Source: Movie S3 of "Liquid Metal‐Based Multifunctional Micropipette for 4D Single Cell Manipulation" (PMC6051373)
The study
The authors pull three-barrel glass capillaries, fill the barrels with liquid gallium to make three electrodes ending at the tip, and test how electrical signals at the tip act on single cultured cells in a Petri dish.

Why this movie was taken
It tests a single PANC-1 cell (human cell line) at the tip of a three-barrel pipette. Two signals are superposed on the electrodes: 10 MHz, 1.6 Vpp, intended to hold the cell, and 400 kHz with 0°, 120° and 240° phases on the three electrodes (3.2 Vpp in the paper, 4 Vpp in the movie legend). Single greyscale view on an inverted microscope; no fluorescent marker is stated. The pipette enters from the right. The larger object below it is not identified by the paper. No clock, frame interval or scale bar is given.

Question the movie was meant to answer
How does the cell at the pipette tip behave while these signals are applied?

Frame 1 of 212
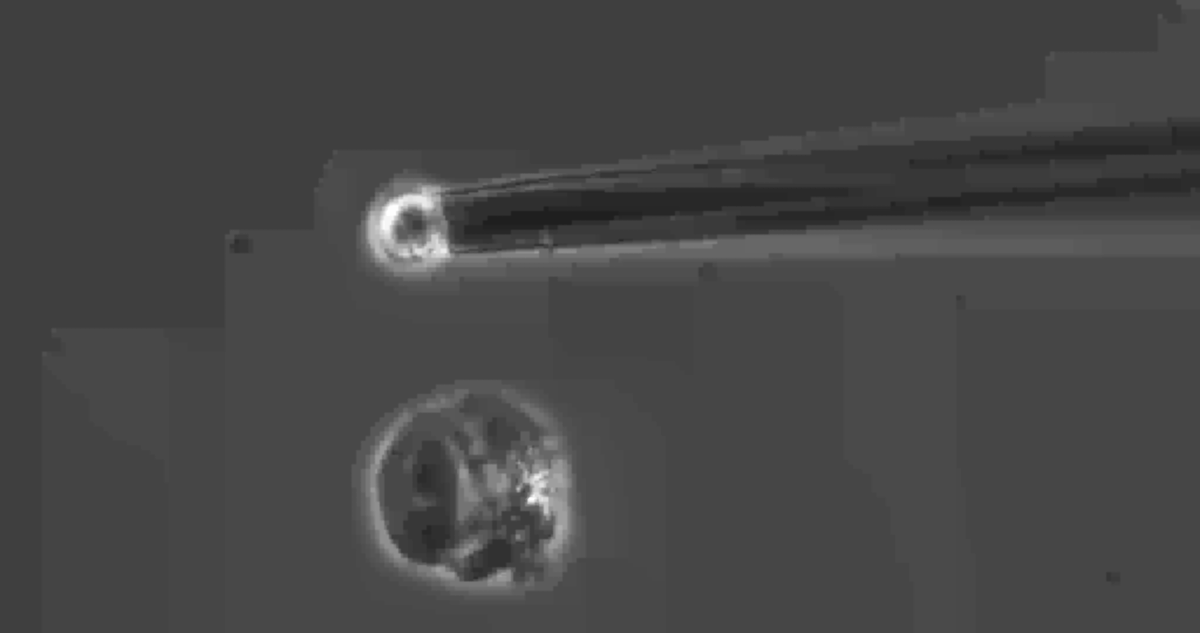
A single PANC-1 cell, from a human pancreatic ductal carcinoma line, sits against the end of the three-barrel pipette. These epithelial cells normally spread on a substrate; this one is compact and rounded, as expected of a detached cell whose cortical actin and membrane tension pull it into a near-sphere. Its bright rim and halo look like phase-type contrast from a thick, round body, and the darker centre cannot be assigned to the nucleus.

Electrically, such a cell is a conducting cytoplasm wrapped in a thin insulating membrane. At 10 MHz the field largely bypasses the membrane and polarizes the interior, so a cell more polarizable than its medium is drawn to the strong field at the electrodes (positive dielectrophoresis). At 400 kHz, charging of the membrane interface lags the field; with three phases 120° apart, the field rotates and that lag can exert a torque. The test is whether the cell turns while staying held.

For now the cell touches the tip, but one frame cannot show whether field, adhesion or simple contact keeps it there, nor whether it is turning. The uneven granular brightness along its lower edge may serve as a rotation marker. The larger, granular body nearby, perhaps a cell cluster or damaged cell, offers a stationary reference if it stays put.

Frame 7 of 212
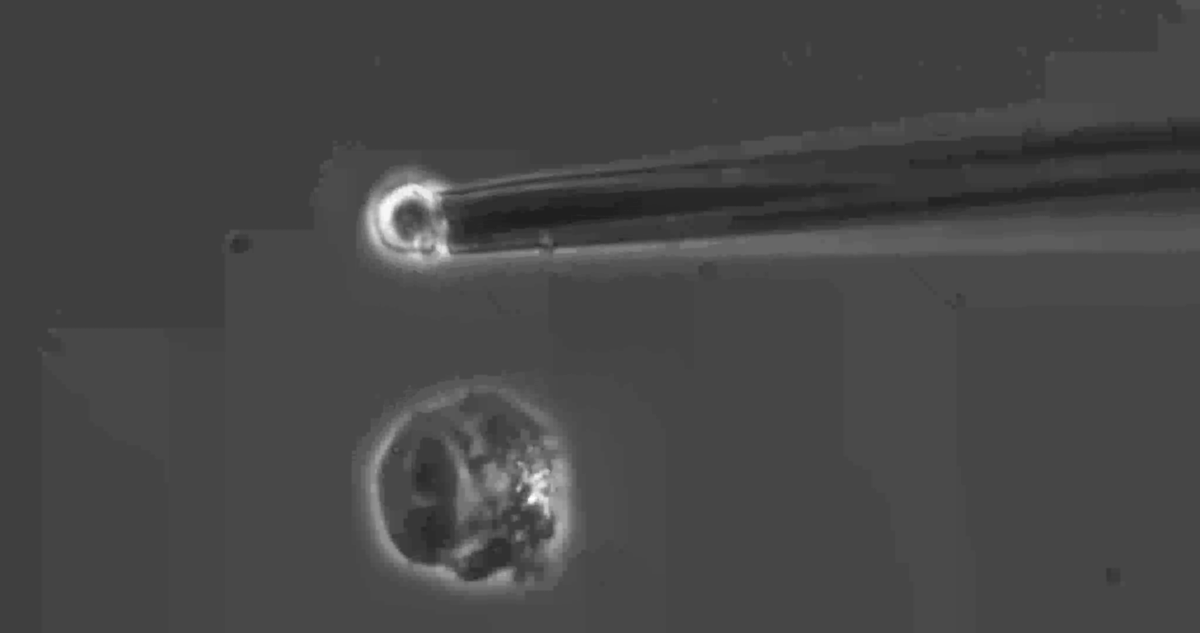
The PANC-1 cell stays against the tip and keeps its rounded outline, but it shifts its seat: its dark centre rises by about a tenth of the cell's diameter while the pipette end does not move. Meanwhile the bright granules along its lower edge, the one facing the larger body, give way to a small rounded feature close to the glass with a thin dark arc beside it. The larger body keeps its internal pattern, so the change is local to the held cell.

One reading is that the cell has begun to turn or pivot on the tip, which would fit a torque from the rotating 400 kHz field. A lopsided cell would shift its centre as it turned. So few frames do not establish a direction, and a small slide along the glass would look similar; compression also hides detail in the first frames. The rounded feature might be a membrane bleb or a vesicle near the surface. If structures on the outline start to travel around it, rotation becomes the better explanation.

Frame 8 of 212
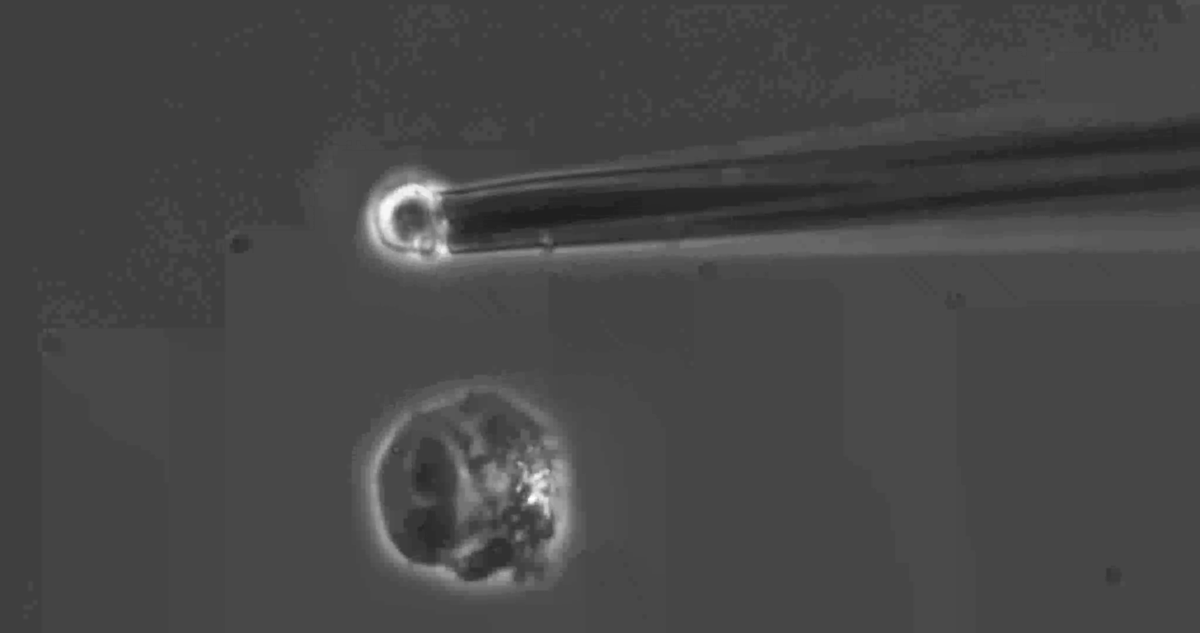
The PANC-1 cell did not visibly change over this single frame. It stays seated on the tip with the same round outline, and the small rounded feature remains on its lower edge beside the glass. That feature is slightly better resolved now, but part of the empty medium was refreshed at the same moment, so the extra clarity need not be a cellular response.

Its persistence makes a real structure on or just under the cell surface more likely, perhaps a bleb or vesicle, though trapped debris would look similar. With no clear travel around the rim, this step neither supports nor excludes rotation: a slowly turning cell would move too little between neighbouring frames. Some of the earlier apparent rearrangement may also have been detail emerging from compression, so the case for turning still depends on structures changing position later.

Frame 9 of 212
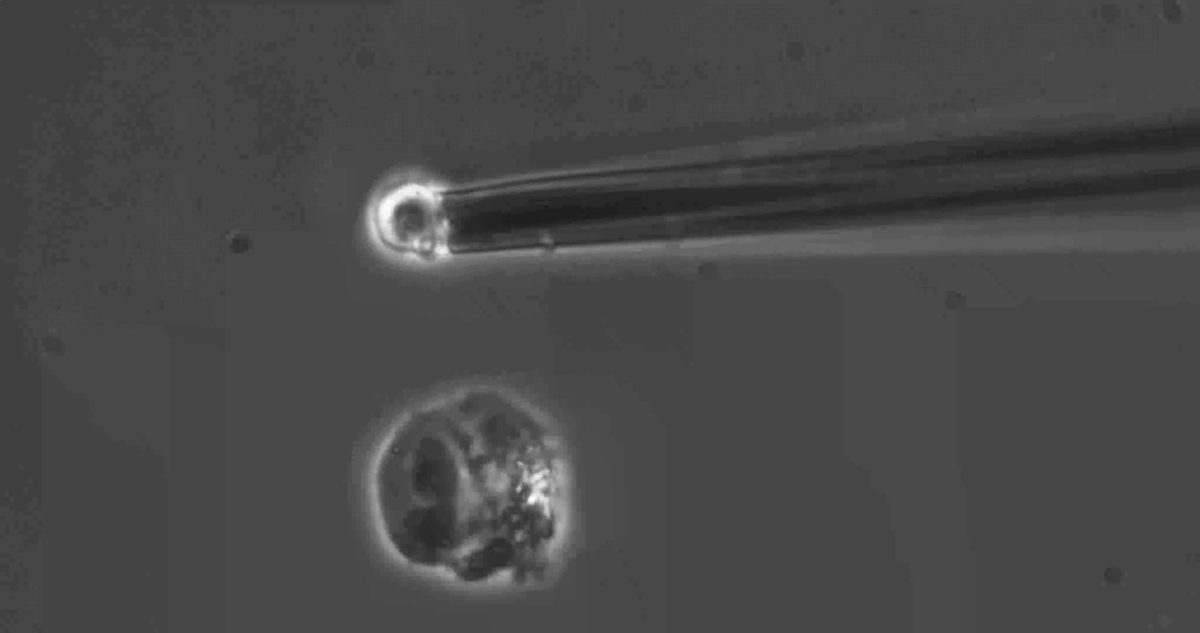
The PANC-1 cell again shows little movement that can be separated from a refresh of the image. It keeps its round outline and its seat on the tip, and its dark centre and the small feature beside the glass stay in nearly the same places. The medium around it also changes brightness in this step, where there is no cell, so part of the change on the cell is probably the same refresh.

The small feature is now clearer as a rounded bulge, edged by a dark line that runs into the cell's own outline. This slightly favours a bleb, where membrane has lifted off the actin cortex, over loose debris, but the bulge has not visibly grown and could still be an attached particle. The steady contact fits a held cell without showing that the 10 MHz field is doing the holding, and any rotation is too slow to detect over one frame.

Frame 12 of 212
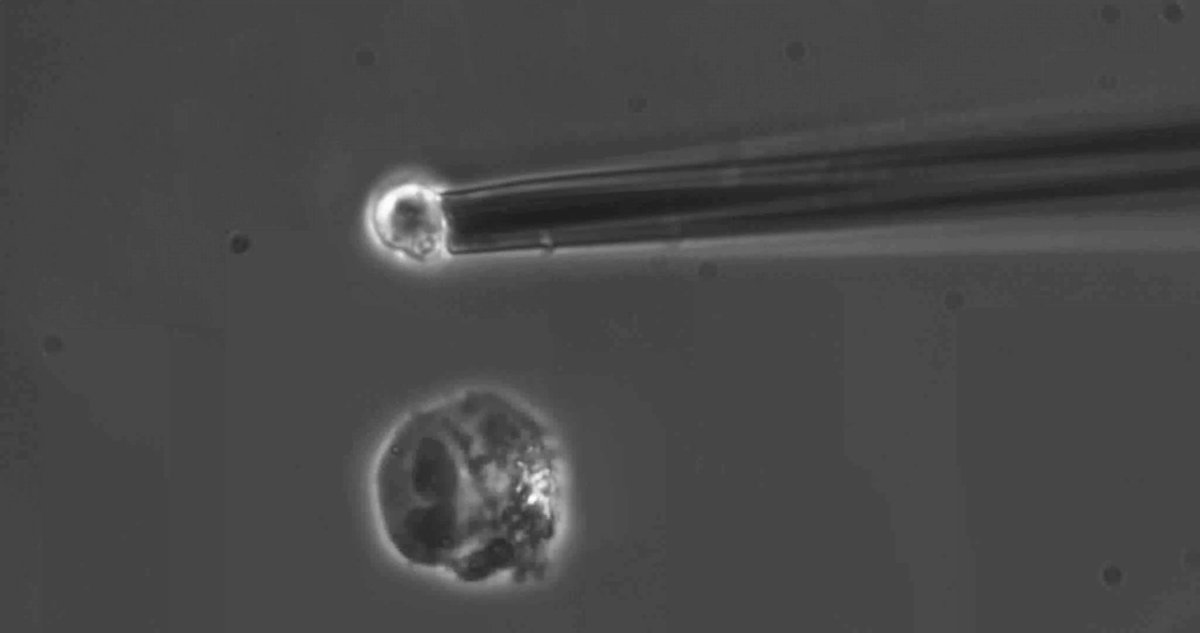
The PANC-1 cell is now visibly turning while it stays on the tip. Its lower edge goes from a smooth arc to an angular bulge, and the corner of that bulge slides along the outline away from the glass, through about 25° around the cell's centre in four frames. The dark centre becomes uneven and a small dark spot shows near the upper rim. The pipette and the larger body keep their detail, so a general focus change is unlikely.

Travel along the outline is what a spin in the image plane would give, clockwise in this view. The small ring-like feature does not follow: it stays beside the glass, just inside the bulging edge. It is therefore a poor marker, perhaps a surface fold or the edge of a lobe seen where the cell meets the glass. A torque from the 400 kHz field could drive the turn, but a bleb spreading along the edge remains possible until the corner travels further.

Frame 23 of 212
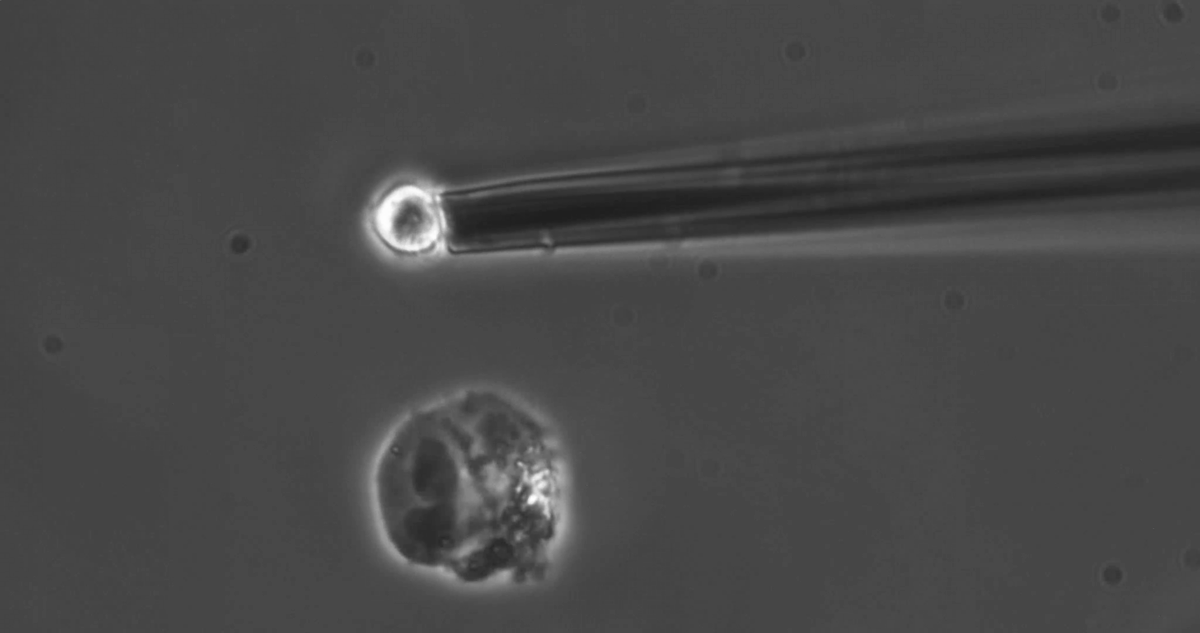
The PANC-1 cell keeps turning on the tip, and structures on its outline now clearly travel around it. The angular corner slides along the lower edge at roughly 8° per frame and reaches the side facing away from the pipette by about frame 20, where it forms the blunt corner seen at frame 23. Behind it a small dark knob comes out beside the glass at frames 14 and 15, follows along the lower edge and fades by frame 19. The bulge flattens as they pass, leaving a smaller dark centre inside a more even bright rim. The larger body keeps its pattern.

A roll about the pipette's long axis would leave structures at a fixed distance from the glass, so this is mainly a spin in the image plane, clockwise in this view. The knob's fading suggests that the axis is somewhat tilted, carrying it out of focus. It could be a membrane fold, a bleb or an attached fragment; blebs forming in turn along the edge would be a less simple explanation. A 400 kHz torque fits continued turning, though without a field-off comparison the cause is unproven.

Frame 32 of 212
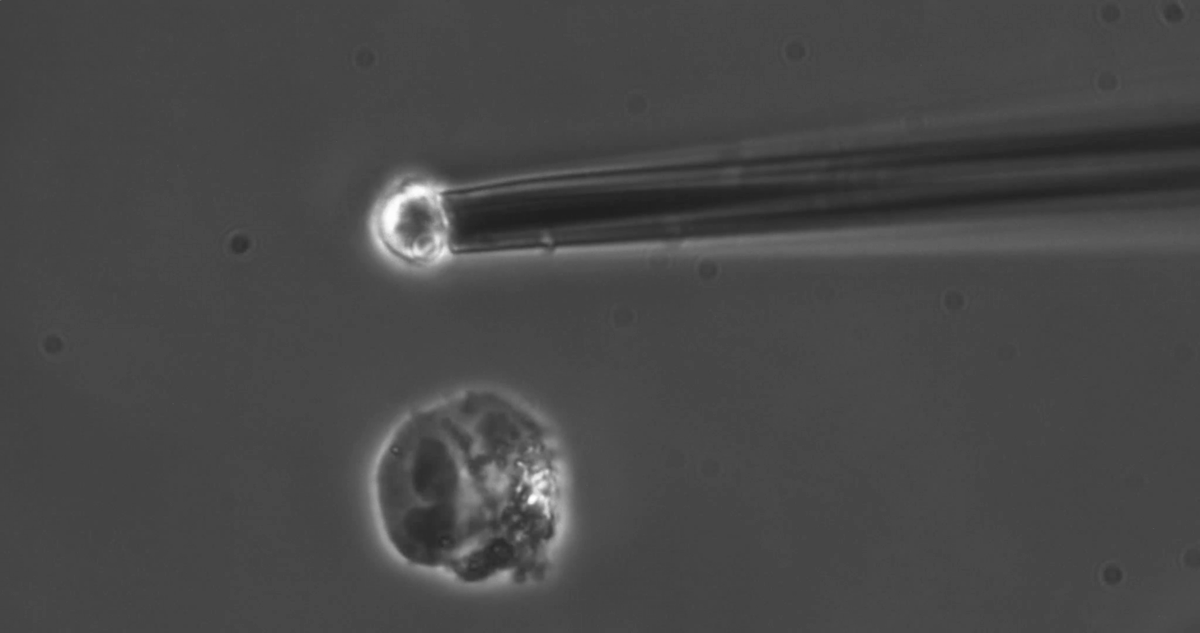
The PANC-1 cell has carried its outline corner from the free side toward the upper edge, so it is partway through a turn, not at its end. The margin trailing from that corner moves about 40° in these nine frames, slower than before, and small irregular folds gather on the upper rim beside it. The dark centre broadens and becomes uneven. Since frame 12 the outline has moved through little more than a third of a circle.

The ring-like feature reappears beside the glass from about frame 26, at nearly the place where it lay before, although the surface has moved on. It therefore probably marks where some part of the cell meets the glass, and its return cannot count as a completed turn. The slower pace could reflect more drag where the cell rests on the pipette, or a weaker drive. The 400 kHz torque is still the likely cause, without a field-off test.

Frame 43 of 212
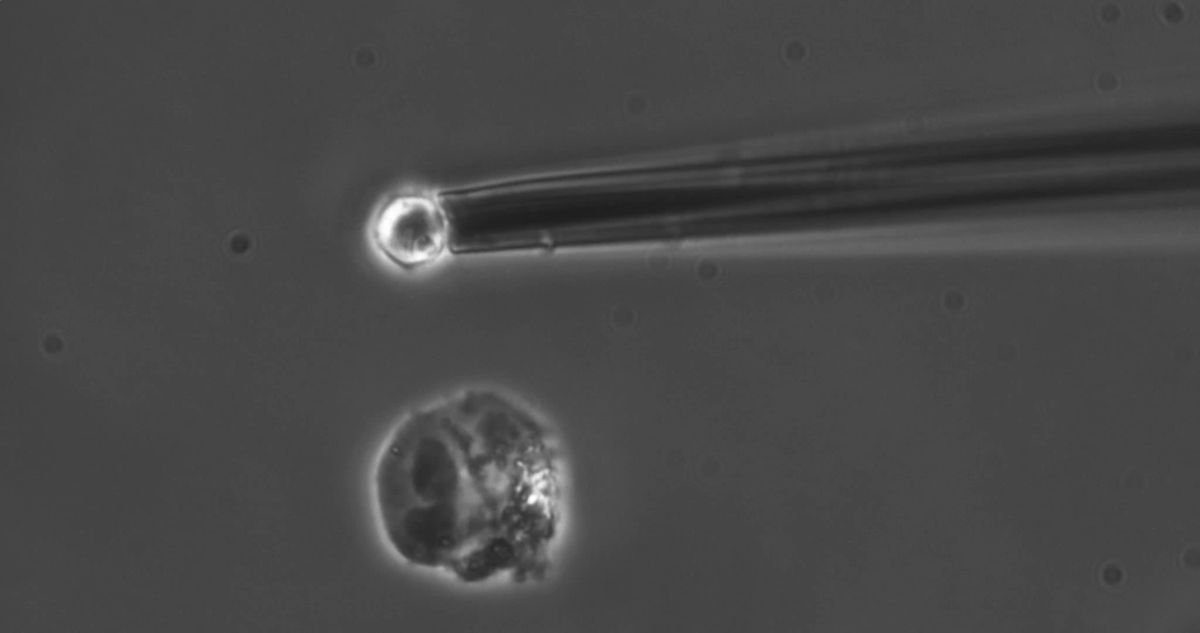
The PANC-1 cell keeps turning on the tip, sweeping its upper-rim folds toward the pipette until they reach the glass. The wisps slide along the upper edge from about frame 34 and disappear at the tip by about frame 41, some 8° per frame, after which the upper rim is smooth. On the lower side a blunt corner forms by frame 43. Motion toward the pipette on the upper edge and away from it on the lower edge is one clockwise spin in this view.

The ring-like feature beside the glass hardly moves until about frame 38, although the outline is travelling past, and then becomes a smaller, dark-centred spot. Its stillness reflects its place at the cell-glass corner and not a pause of the cell. The bright body also sits lower against the tip by frame 43, by about a tenth of its diameter, as a lopsided cell would when spinning off-centre. Friction at the glass may set the uneven pace, though a varying 400 kHz drive is possible.

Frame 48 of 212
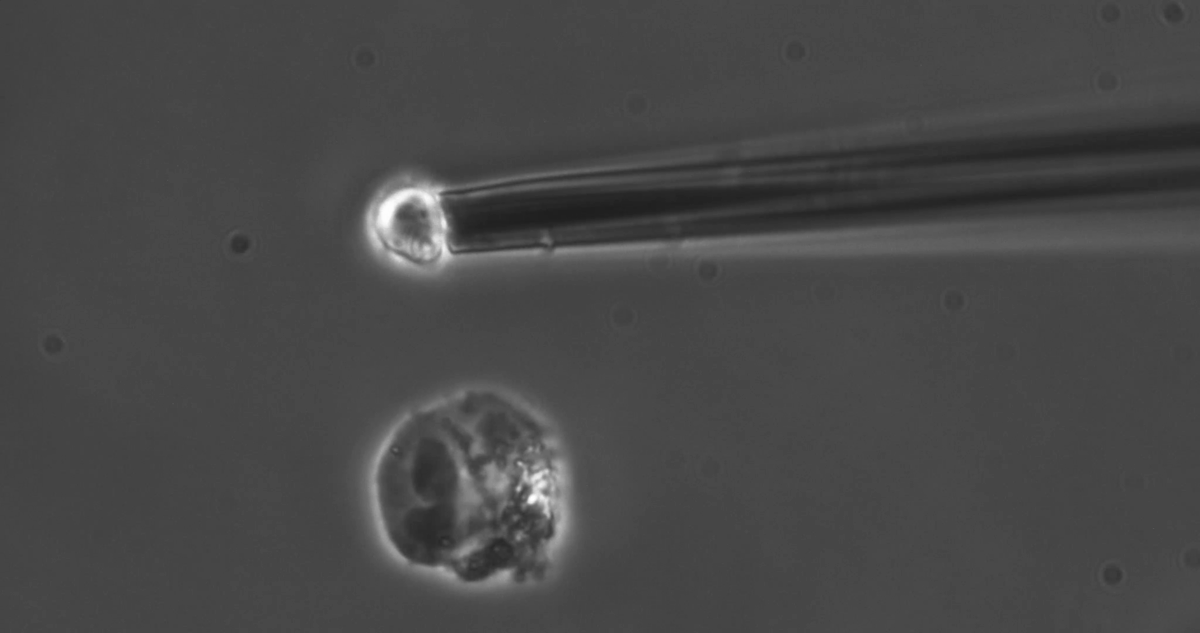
The PANC-1 cell continues its turn quickly, bringing the part of its surface that has passed the glass out along the lower edge. The dark-centred spot fades within about two frames. A lobe with bright streaks and granules spreads from beside the glass, bounded by a thin dark contour, and its leading corner slides toward the free side at roughly 10° per frame. The thick bright rim lies mainly on the opposite, upper side. The larger body is unchanged, so the change belongs to the held cell.

This bulging lobe and its slanting edge resemble the face at frames 12 to 14, about 35 frames earlier, so the cell has probably completed its first full turn since then. A clockwise spin in this view explains both the folds lost at the glass on the upper side and the surface now emerging on the lower side. The streaks may be folded membrane or small blebs; a new bleb filling here could also make a lobe. If this is a true repeat, the small dark knob of frames 14 to 17 should follow next.

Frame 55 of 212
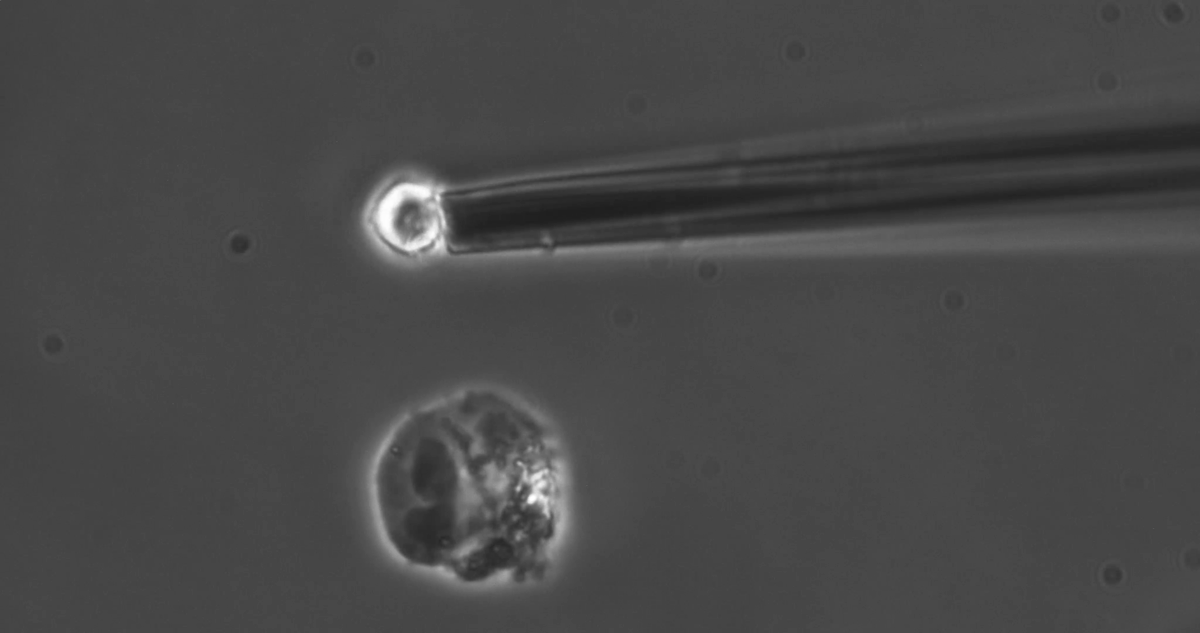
The PANC-1 cell keeps spinning on the tip and repeats an earlier sequence in the same order. The dark knob comes out beside the glass at about frame 49, slides along the lower edge away from the pipette and fades by frame 55, just as it did between frames 14 and 19. A dark spot shows briefly in the upper part of the centre. The lobe then flattens, a blunt corner faces away from the pipette, and a small dark centre sits inside an even, bright rim.

The match with frames 12 to 23 is close and comes about 35 frames later, which gives the length of one full turn. Rocking back would replay the faces in reverse, so one-way turning is strongly favoured. The knob's return to the same place in the sequence suggests a lasting structure, such as a membrane fold or attached fragment, carried round by the cell, although a bleb regrowing there is not excluded. Contact persists throughout, but its electrical cause remains untested.

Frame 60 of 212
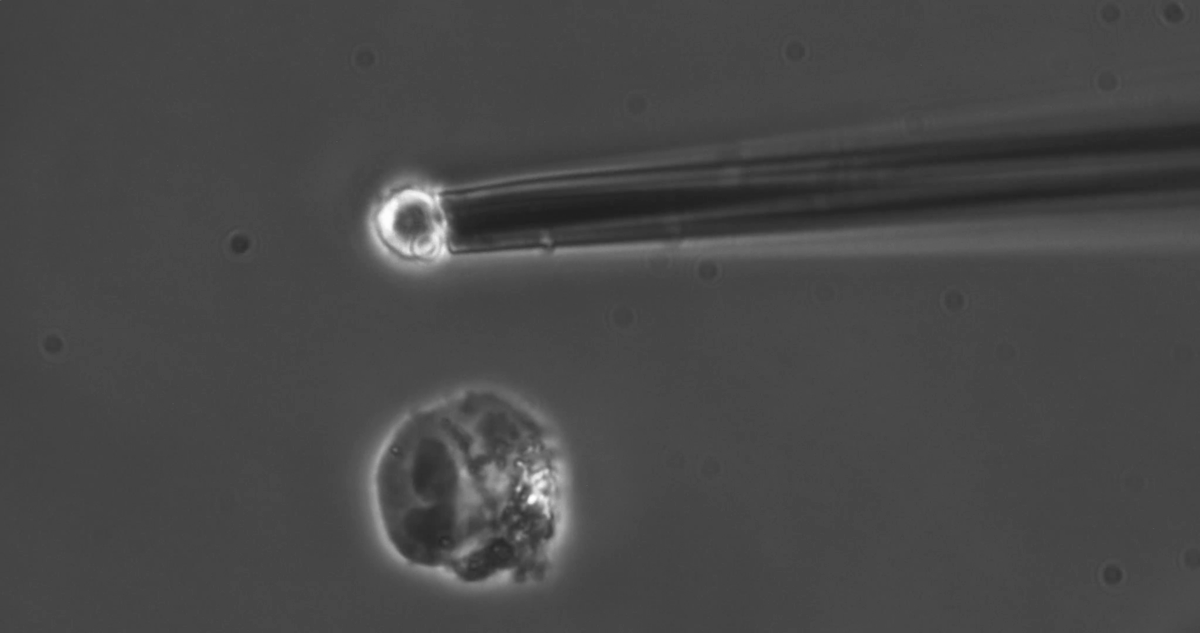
The PANC-1 cell keeps turning while seated on the tip and replays the next part of the earlier sequence, which strengthens the case for repeated spinning in one direction. The blunt corner passes the free side and its margin moves on toward the upper edge, where the rim becomes irregular with a thin contour outside the bright body. Beside the glass, faint texture sharpens over about two frames into a distinct ring. The same steps ran from about frame 23 to frame 28, some 33 frames earlier, close to the 35-frame turn just completed.

The ring again forms at the same place against the glass while the outline moves past it, so it probably shows which part of the cell is passing that corner. A new bleb could also form a ring this quickly, but would not explain the repeated order. The 400 kHz torque remains the likely driver, still without a field-off test.

